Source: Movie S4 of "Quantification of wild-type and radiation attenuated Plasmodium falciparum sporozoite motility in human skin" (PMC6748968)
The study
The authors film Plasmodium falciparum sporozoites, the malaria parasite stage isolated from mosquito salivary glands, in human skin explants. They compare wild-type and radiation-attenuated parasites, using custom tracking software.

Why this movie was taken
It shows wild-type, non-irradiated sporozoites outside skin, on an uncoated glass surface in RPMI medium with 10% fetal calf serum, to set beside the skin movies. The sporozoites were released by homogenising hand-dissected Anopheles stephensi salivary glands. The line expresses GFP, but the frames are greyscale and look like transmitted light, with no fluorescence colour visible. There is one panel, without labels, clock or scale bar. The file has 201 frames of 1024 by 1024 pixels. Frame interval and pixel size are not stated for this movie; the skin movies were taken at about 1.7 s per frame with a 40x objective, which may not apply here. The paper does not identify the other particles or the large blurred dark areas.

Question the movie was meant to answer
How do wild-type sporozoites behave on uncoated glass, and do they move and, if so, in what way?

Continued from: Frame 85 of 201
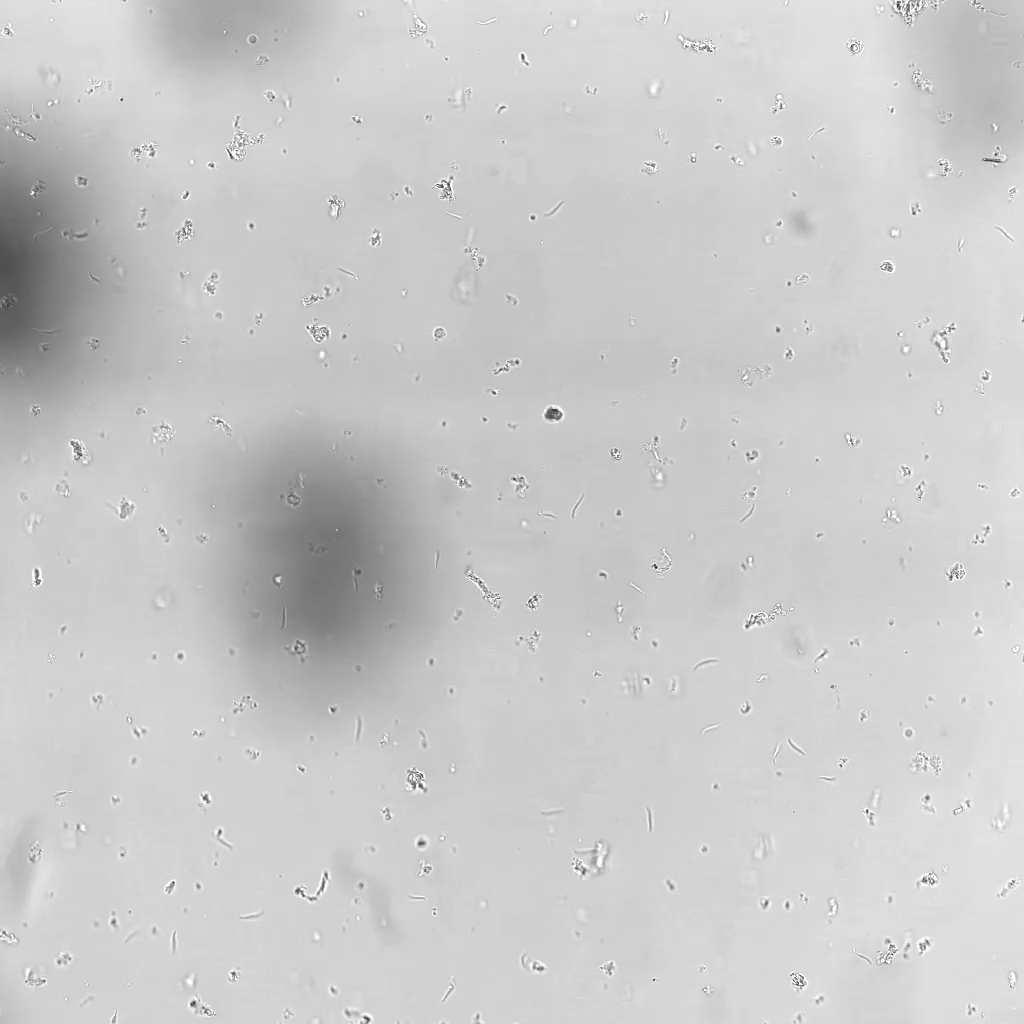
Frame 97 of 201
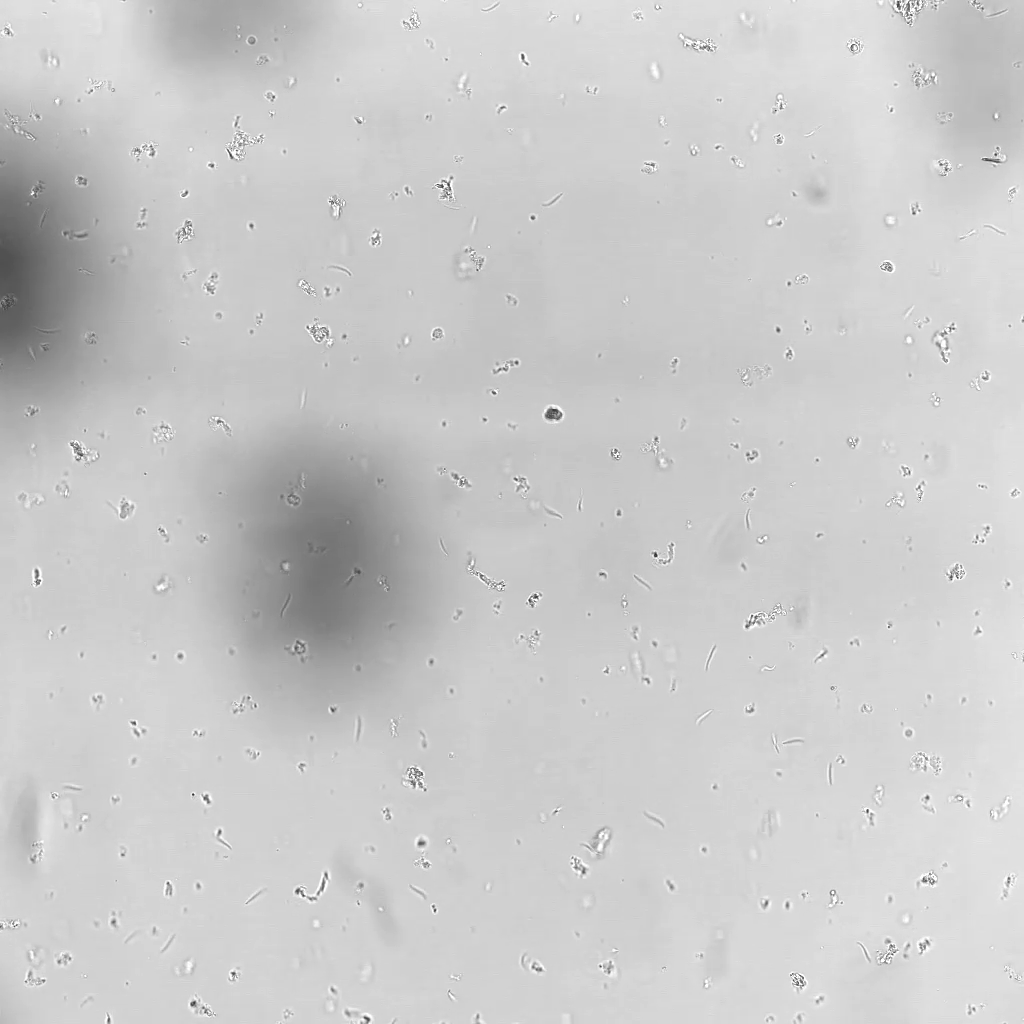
The sporozoites are still reorienting without gliding, and the clearest attachment short of complete immobility is a tether at one end. Below and to the left of the large shadow, one parasite still hangs from the same spot beside a fixed dark particle, as it has since the start, its free end holding toward the lower right with only small swings. The current has not carried it away, so that end is probably stuck to the glass or the particle. One such anchor gives a pivot but no traction; other work calls active movement about one attached end waving (PMC12884444), but thermal motion and flow could also move this body.

In the large shadow, another swings from upright to strongly tilted, quickly at first and then more slowly, with its upper end beside another fixed particle. That could be a second tether, but one swing does not separate a pivot from a loose body passing close by.

Toward the bottom left, another parasite turns steadily from level to steep, then partly returns. Its centre shifts by less than a body length, which argues against sustained circling. Far below the dark cell, one of two neighbours leaves clear focus while the other tilts, so some remain free to move in depth. The upright parasite below the shadow remains fixed. Loose, end-tethered and firmly held parasites thus coexist, none converting its contact into travel.

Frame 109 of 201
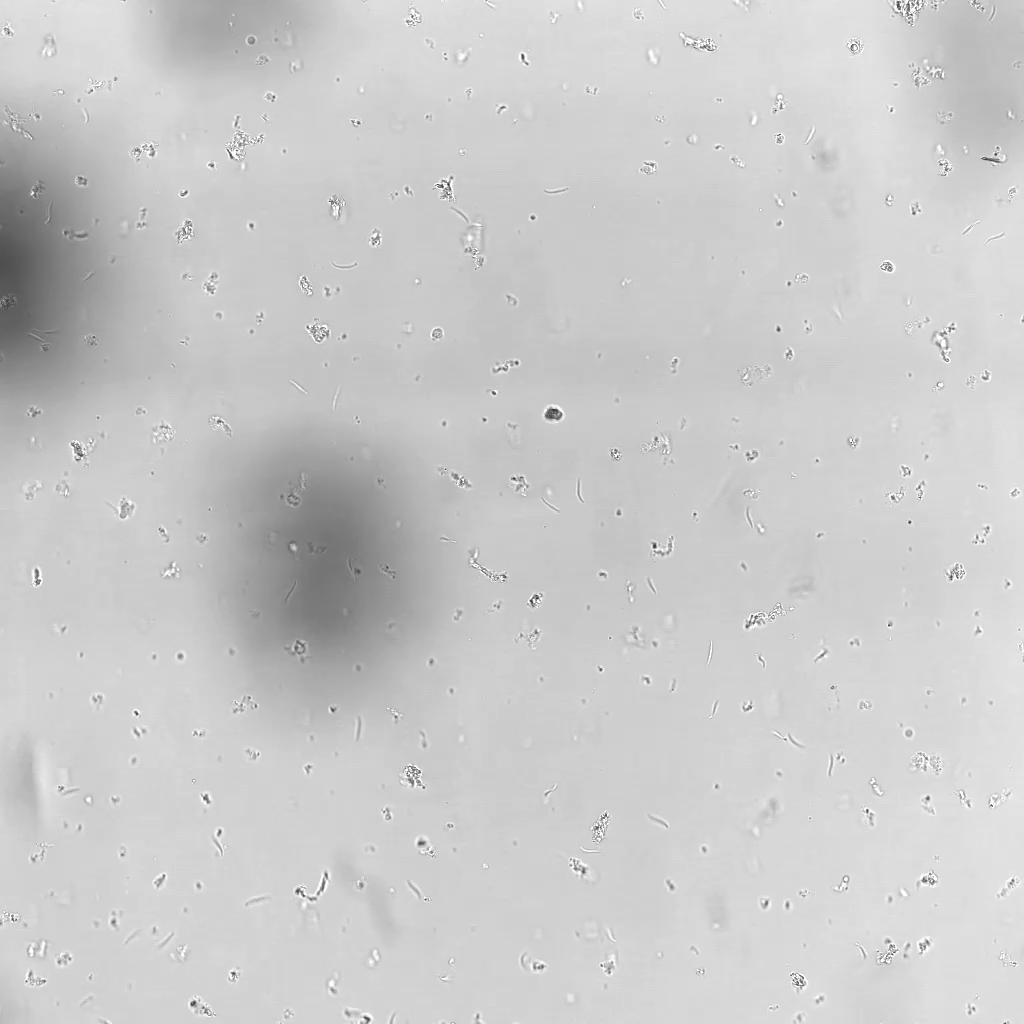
The sporozoites are still not gliding, and the one beside the dark particle in the large shadow was probably not anchored there by its upper end. It turns through upright to lean the opposite way, and its body shifts upward, so that the particle now lies near its lower end. A fixed upper end should have stayed at the particle. The contact was probably loose, or the two are merely close neighbours while the weak current carries the parasite past; a short slide along the particle is possible, but it spans only about a body length and does not continue. The parasite tethered below and to the left of the shadow behaves differently, swinging farther downward while its attached end stays in place.

In the shadow, another parasite tilts toward level, then returns to steep, and one near the bottom left also rocks back and forth, both reversals that suit thermal rotation. Above the shadow, a crescent that was arched upward ends bowed downward, and another parasite has come into focus, consistent with bodies free to roll and tilt. The upright parasite below the shadow remains fixed, still the clearest example of attachment without propulsion.

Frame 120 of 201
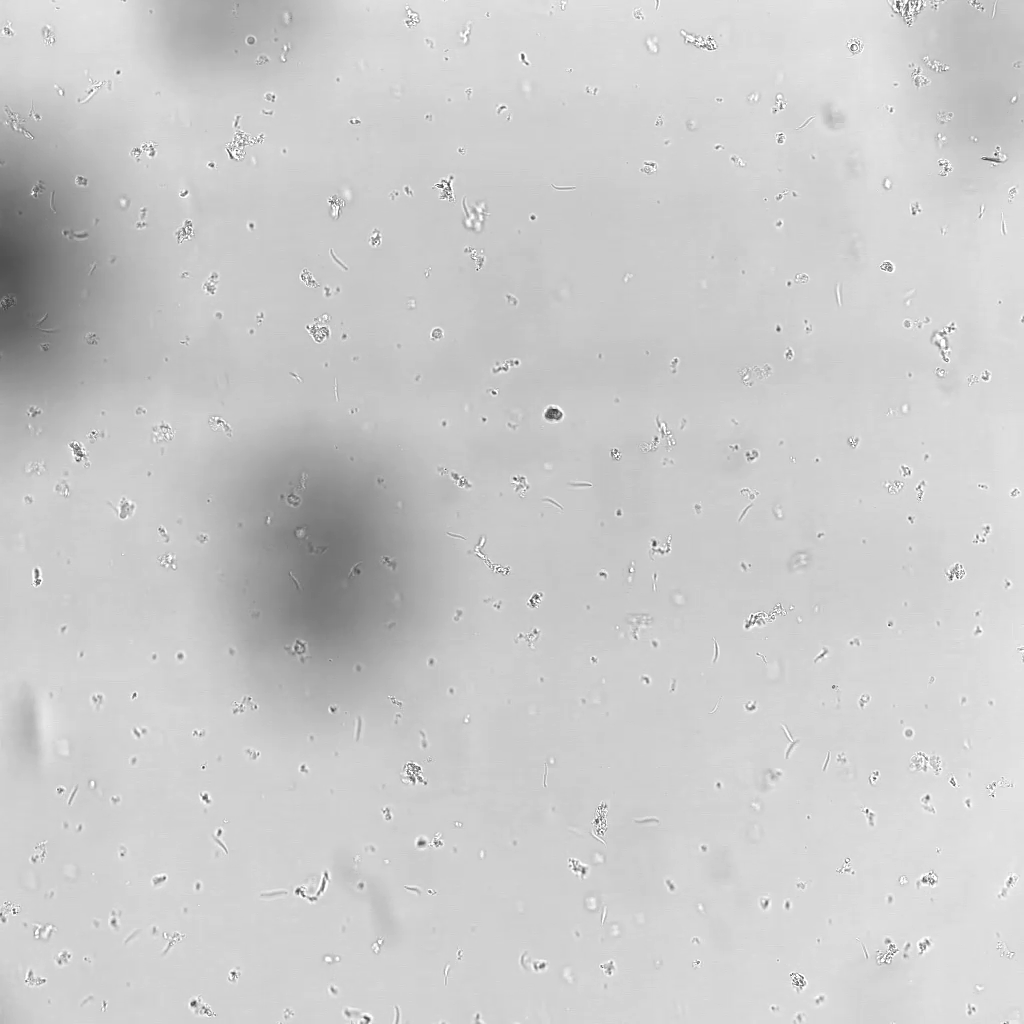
The sporozoites keep rotating without gliding, and this interval gives a large turn with almost no travel. In the pair below the dark cell, the upright member ends nearly level, about a right angle away, its centre shifted by less than half a body length. Its neighbour keeps roughly the same heading. Circling would have carried the turning parasite along an arc, so thermal rotation just above the glass fits better, with slow active pivoting still possible.

In the large shadow, the parasite beside the dark particle swings back through upright to its earlier lean, undoing its previous turn. The other one there also passes through upright to the opposite lean. The first one's return fits a loose pivot or chance neighbour better than the start of a slide along the particle.

Far below the dark cell, two close neighbours, previously leaning alike, end at a marked angle to each other, again not as one current would turn them. Another parasite at the right has sharpened into focus. The upright parasite below the shadow remains fixed.

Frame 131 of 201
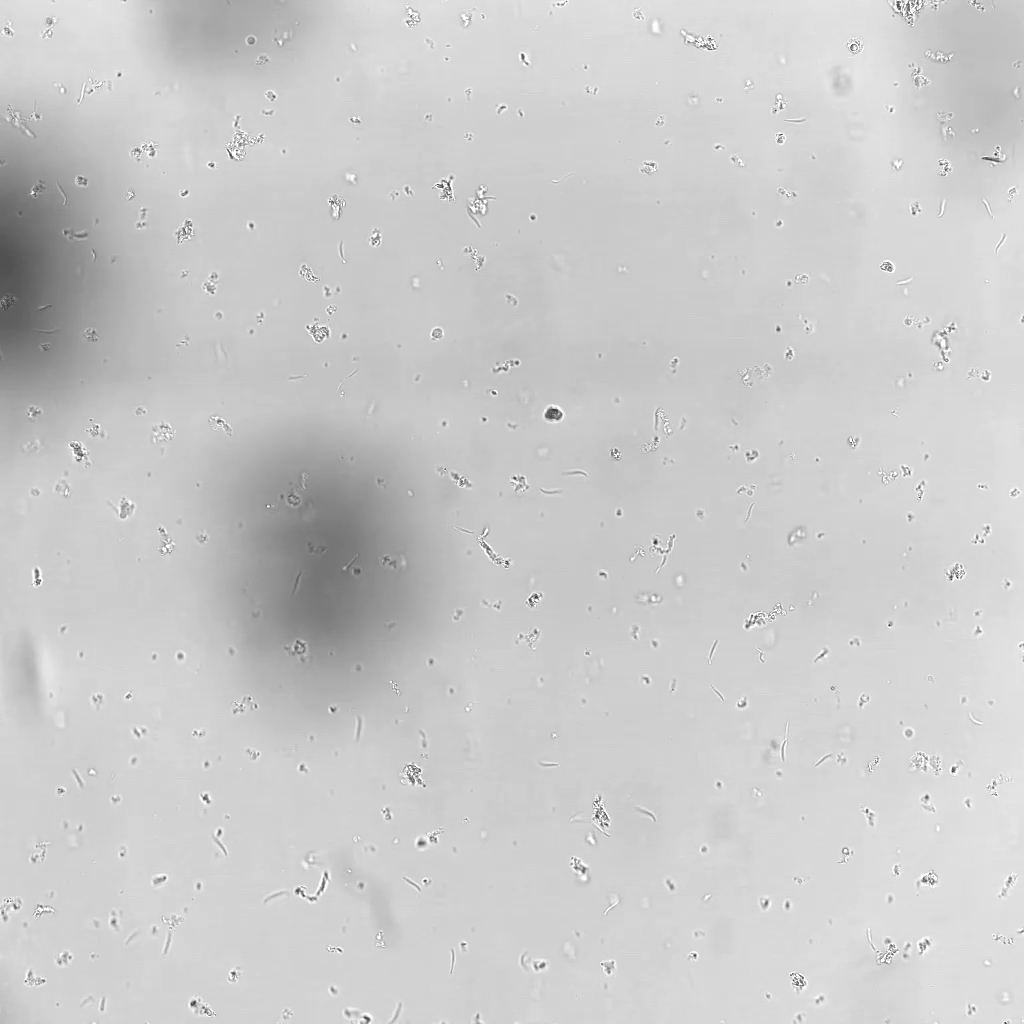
The loose sporozoites are still rotating without gliding, and the weak current carries them together, here by about a quarter to half a body length. Both members of the pair below the dark cell move the same way, as do several parasites farther down, whatever direction their bodies point. Blurred material outside the focal plane at the left edge travels more than a body length in that direction, while attached debris and the dark cell stay put. This fits flow that is slower near the glass; gliding would carry each parasite along its own axis. The current moves them together without turning them together.

In the large shadow, the parasite away from the dark particle swings through upright early, then holds its new lean. Another, toward the lower left, crosses upright late. Independent thermal rotation on top of drift fits both, though active flexing remains possible. The upright parasite below the shadow and the one tethered to its lower left resist the drift, strengthening the case that both are attached.

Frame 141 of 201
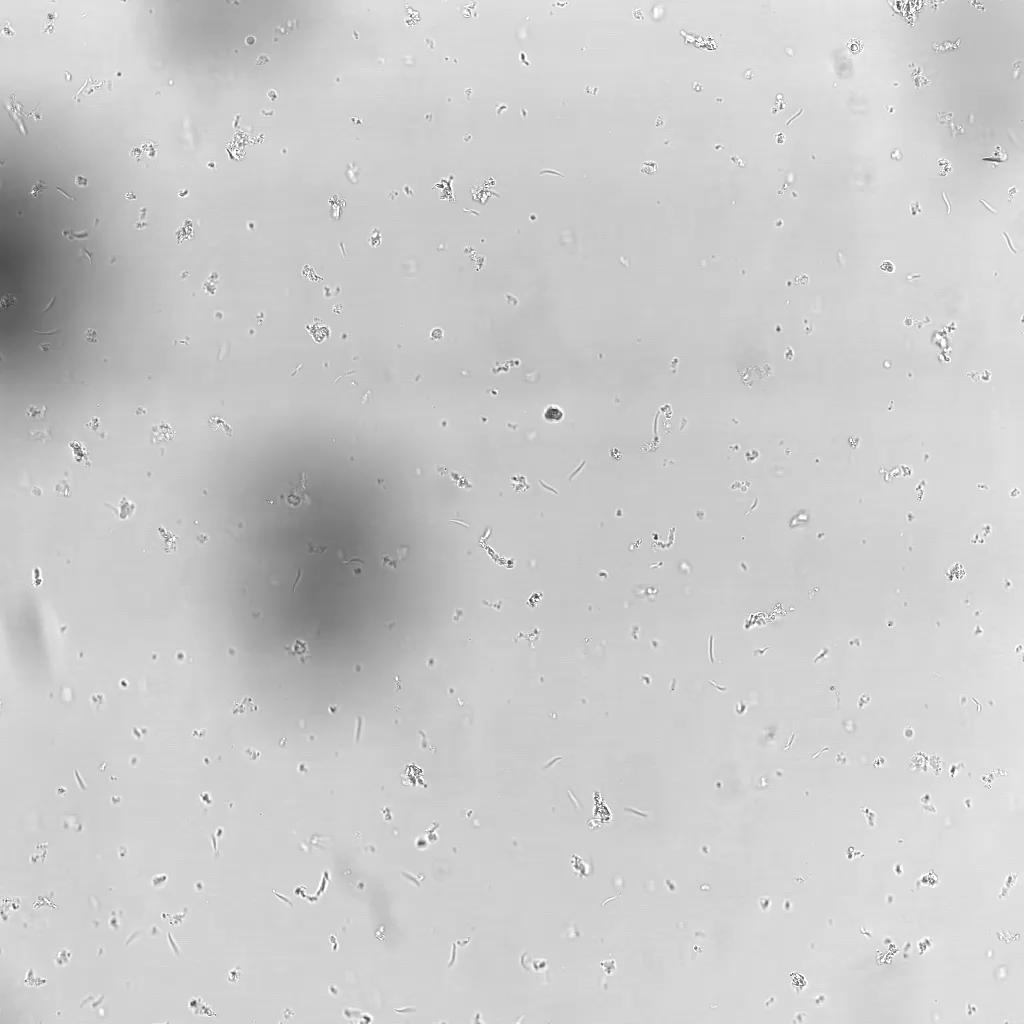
The sporozoites still do not turn contact with the glass into gliding, while the weak current continues: out-of-focus particles shift the same way by about half a body length or more, the parasites nearer the glass much less. This supports a current that slows toward the surface. The pair below the dark cell now turn in opposite directions, the upper one from nearly level to steep, with little displacement, so independent thermal rotation still fits best.

In the large shadow, the parasite beside the dark particle holds its lean, then quickly turns level and shows an arch late on, probably rolling as it turns. Its neighbour leans over and recovers. Below and to the left of the shadow, the tethered parasite swings toward upright beneath its anchor while its attached end stays beside the small dark particle. Its attachment point has now outlasted many swings, unlike the brief contact in the shadow, so a real tether is the best reading, though whether the swings are active is not shown. The upright parasite below the shadow stays fixed, neither drifting nor gliding.

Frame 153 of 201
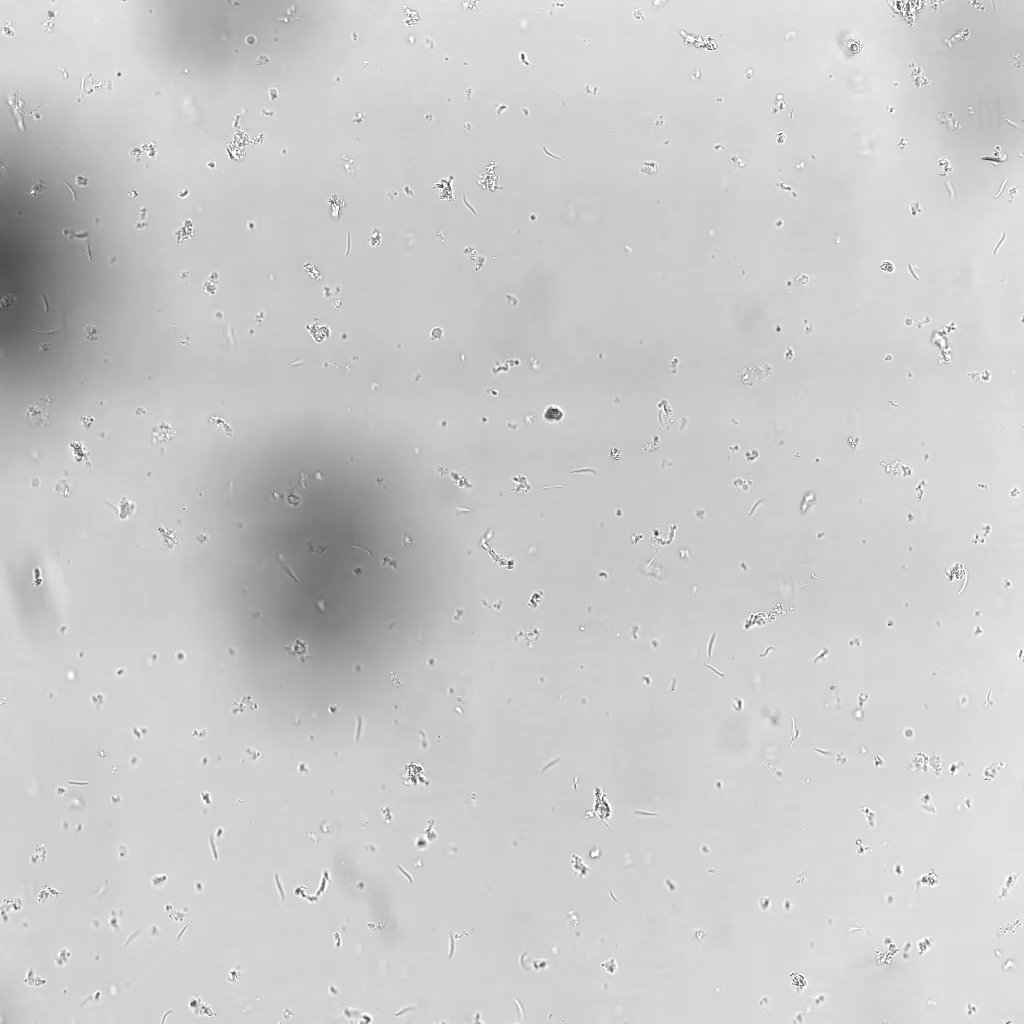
The sporozoites still turn freely without gliding. Left of the large shadow's lower edge, one turns steadily from steep to nearly level while its centre hardly moves. Beside the curved debris farther down, another becomes upright within the first half, then stays near that angle. Circling would have displaced both along arcs, so thermal rotation remains the likelier cause, though slow active pivoting is possible.

In the shadow, the parasite beside the dark particle loses and regains its arch, ending about half a body length farther from the particle, further evidence against a fixed tether there. Its neighbour swings through upright to the opposite lean. The pair below the dark cell both end nearly level, but the lower one fades, probably by tilting out of focus.

Out-of-focus material at the left edge shifts more than a body length while nearby focused parasites move much less, so the weak current probably persists. The upright parasite below the shadow remains fixed against it.

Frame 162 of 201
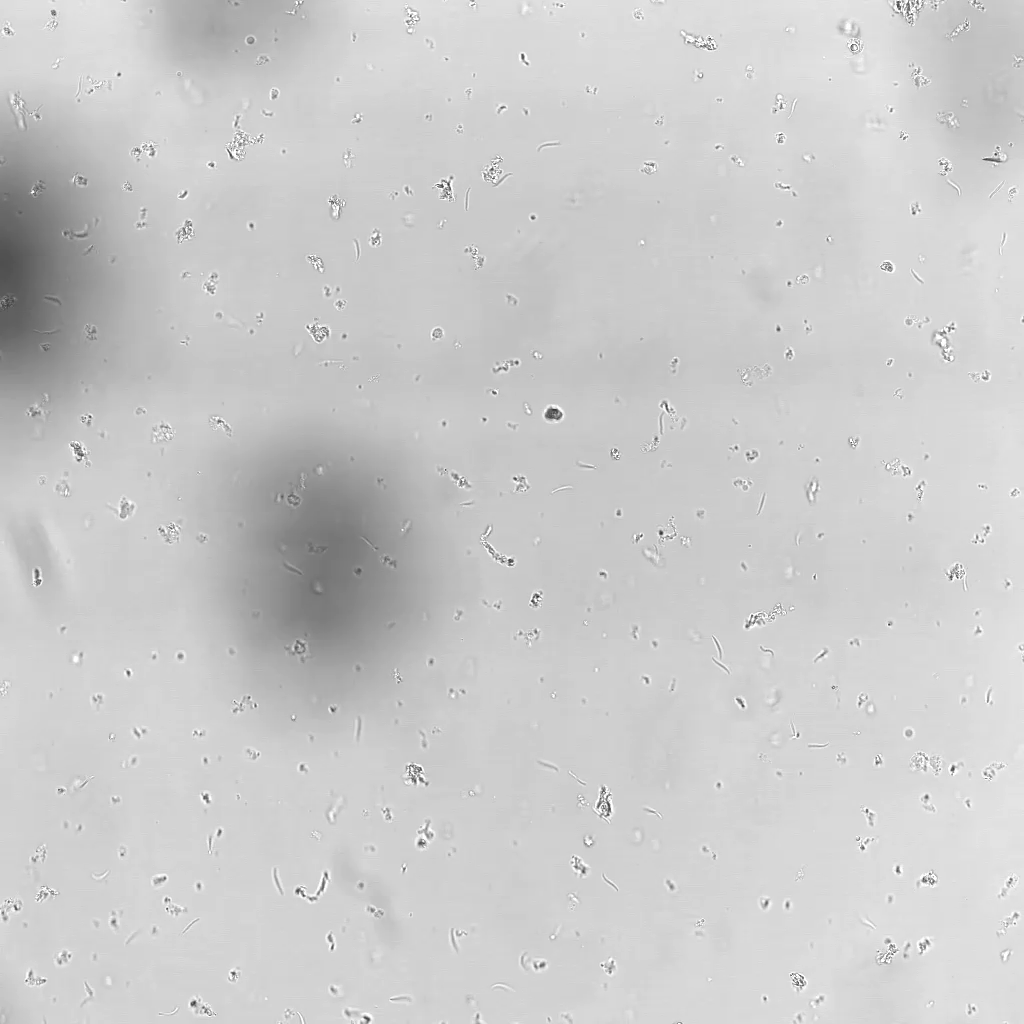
The sporozoites are still rotating in place without building traction. The one that had levelled left of the large shadow's lower edge holds that angle at first, then swings up to a diagonal late in the interval, its centre moving well under a body length. In the shadow, the parasite away from the dark particle briefly steepens, then reverses and ends close to level. Its arched neighbour turns steep, levels partly, and steepens again. Thermal rotation explains such back-and-forth better than circling, although weak flexing is not excluded.

The lower member of the pair below the dark cell is sharp and bowed again, which supports the reading that it had faded by tilting out of focus. Right of the curved debris, another parasite appears progressively shorter, then vanishes, probably by tipping or lifting out of the focal plane. The upright parasite below the shadow remains fixed, so the contrast persists between loosely held bodies and one that is attached but not propelling itself.

